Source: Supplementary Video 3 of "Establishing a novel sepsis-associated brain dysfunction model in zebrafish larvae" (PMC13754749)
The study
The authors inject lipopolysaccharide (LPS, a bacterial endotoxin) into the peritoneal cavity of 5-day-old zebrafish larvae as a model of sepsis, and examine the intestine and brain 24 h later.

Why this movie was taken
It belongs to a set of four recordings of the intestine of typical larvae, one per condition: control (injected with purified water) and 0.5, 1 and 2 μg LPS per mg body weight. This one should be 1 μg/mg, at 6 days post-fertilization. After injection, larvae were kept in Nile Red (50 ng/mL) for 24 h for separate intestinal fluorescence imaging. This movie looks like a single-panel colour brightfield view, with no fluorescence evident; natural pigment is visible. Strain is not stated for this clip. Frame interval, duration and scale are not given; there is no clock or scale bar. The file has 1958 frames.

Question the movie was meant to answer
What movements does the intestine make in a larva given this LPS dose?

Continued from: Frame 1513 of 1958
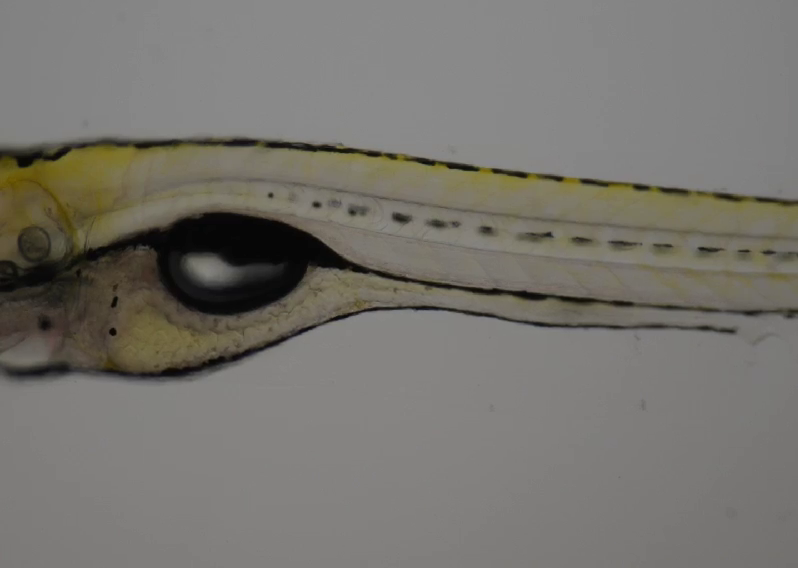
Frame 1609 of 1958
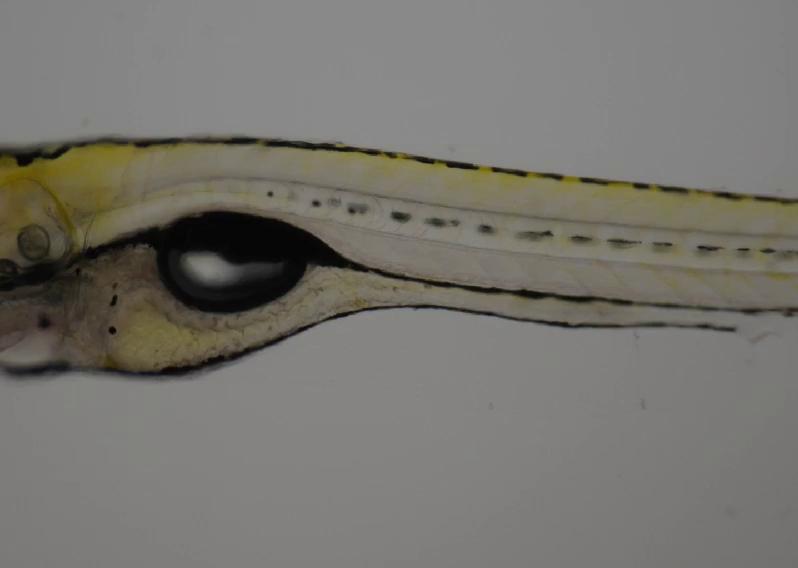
The second ventward wave moves on toward the vent and reaches its largest size, while the bulb shows only weak movement. The bulge now lies almost six-tenths of the way from the swim bladder to the vent, stands out by a little more than a tenth of the gut's depth and ends in a short, abrupt step on its tailward side. Fluid pushed against a segment that has not yet opened would probably give such a front, with circular muscle shortening behind it.

In the bulb the yellowish material spreads very slightly tailward late in the interval, by about 2% of the swim bladder's length, so its contents are not being gathered. The scalloped folds on it flatten to a finer, cracked-looking surface, which could be a change of tone or folds leaving the focal plane. At the bulb's rear end the wall shows only a faint slide tailward where, on the earlier rhythm, a headward pull would be due. The next bulb wave is therefore weak or late. That is a normal possibility in a variable gut and cannot by itself be blamed on LPS.

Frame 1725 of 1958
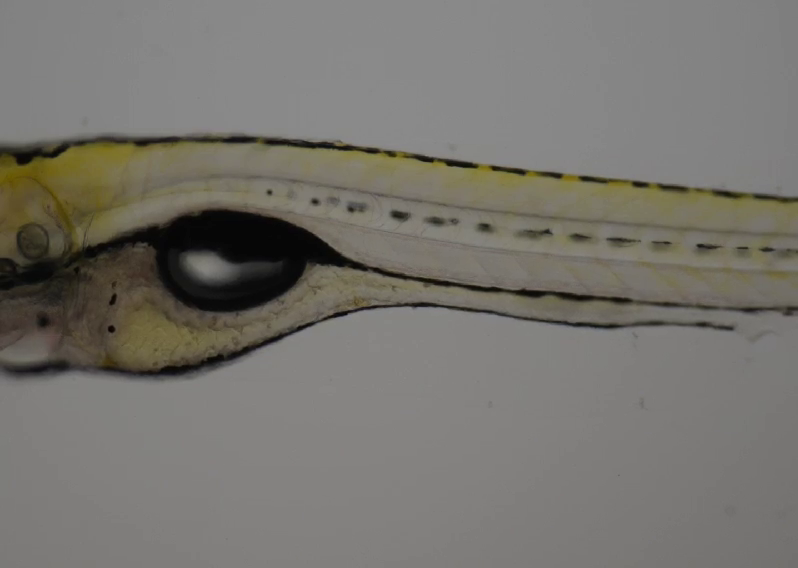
The bulb makes a faint headward movement of its wall, with little effect on the contents. A weak slide and return of the folds passes from beneath the rear of the swim bladder toward its middle by the end of the interval, slower and much smaller than the first waves. The yellowish mass spreads tailward by about 2% of the swim bladder's length or simply holds its place, and its surface becomes scalloped again. A weak wave of circular muscle shortening would explain the order of the fold movement, although at this size focus drift may add to the change in texture.

The ventward bulge keeps moving, from almost six-tenths to two-thirds of the way between the swim bladder and the vent, and still stands out by about a tenth of the gut's depth. The outline behind it flattens again, so the swelling is being passed along rather than spreading.

The gut is therefore still coordinated in both directions late in the recording, with the bulb weaker than at the start and the intestine behind it at least as active.

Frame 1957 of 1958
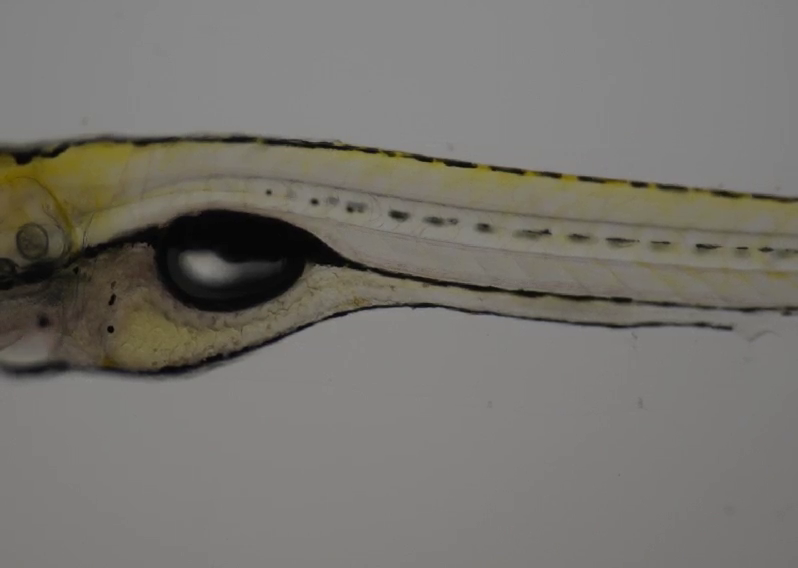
The bulb begins another headward wave at its rear end as the recording closes. Around and after mid-interval the folds beneath the rear of the swim bladder are pulled headward by about 3% of its length, stay there, and are only starting to return at the end. The yellowish material shifts little, because the wave has not reached it. Behind the bulb, the second ventward bulge slows and flattens about seven-tenths of the way to the vent, and a new swelling appears late, less than halfway along, where the earlier two began.

Across the movie the bulb contracts in repeated waves that run from its narrow end toward the head, at first about 420 frames apart, and the intestine behind it sends bulges toward the vent about 750 frames apart. The first two bulb waves gathered and released the contents strongly; later ones did so less. This larva therefore keeps coordinated motility in both directions at the presumed 1 μg/mg dose. One larva without a clock cannot show whether LPS altered the rate, and the weakening could be natural variation.

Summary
In the larval gut, smooth muscle coordinated by enteric neurons moves contents through an epithelial tube. Here it worked in two directions. In the bulb, waves of wall movement ran from the narrow rear end, behind the swim bladder, toward the head. One was under way at frame 1; others began near frames 270, 700 and 1110, about 420 frames apart, then a faint one near 1560-1600 and another near 1850. Each of the first two gathered the yellowish contents headward (frames 85-200 and 460-645) by about a sixth of the swim bladder's length, and release followed (253-449, and 757-869). Later waves moved them less. In the intestine behind, a small outward bulge formed less than halfway to the vent around frame 520-640 and travelled ventward to about 1300; a second followed from about 1200 to the end, and a third was starting by 1921. Each stood out by about a tenth of the gut's depth. The larva drifted slightly as a whole, so these movements are judged against its own trunk, swim bladder and liver-edge pigment cells. Circular-muscle shortening probably drove both, though no contracting ring was resolved.

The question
Largely answered for this larva. At the presumed 1 μg/mg dose its intestine makes rhythmic headward waves in the bulb, which gather and release the contents, and slower-recurring ventward waves behind it, about 750 frames apart. Transport of solid contents to the vent is not seen; propulsion is inferred from the moving bulge. Without a clock, real rates and speeds cannot be given. For scale, other work reports about two contractions per minute in 6-day larvae (PMC11708011). Headward bulb waves also appear in the three companion recordings, at roughly 300 and 350 frames in the two presumed to be control and 0.5 μg/mg, and ventward waves in the one presumed to be 2 μg/mg. With one larva per condition, unconfirmed doses and no proof of equal frame rates, the movie cannot show whether LPS slowed, strengthened or disorganised motility.

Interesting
First, bulb waves recur regularly but weaken: the contents' shift falls from about 28 to 10 pixels over the first three waves and is smaller later. Tiring, a natural lull or a slight change of view could explain it. Confidence in the weakening is high, in any LPS cause low. Longer recordings of many larvae per dose would test it.

Second, the bulb and the intestine behind it keep different rhythms, the ventward waves recurring at nearly twice the interval. Separate pacemakers, or ventward waves launched after every second bulb wave, could both give this; with only two full ventward waves, confidence is low. Calcium imaging of circular muscle along the whole gut would separate them.

Third, the yellowish material moves with the waves and flows back between them, which favours luminal contents, perhaps bile-tinted, over yolk. Confidence in luminal contents is moderate, in bile low. A fluorescent meal or bile-acid reporter would test it, and would show whether the travelling bulge carries fluid to the vent.

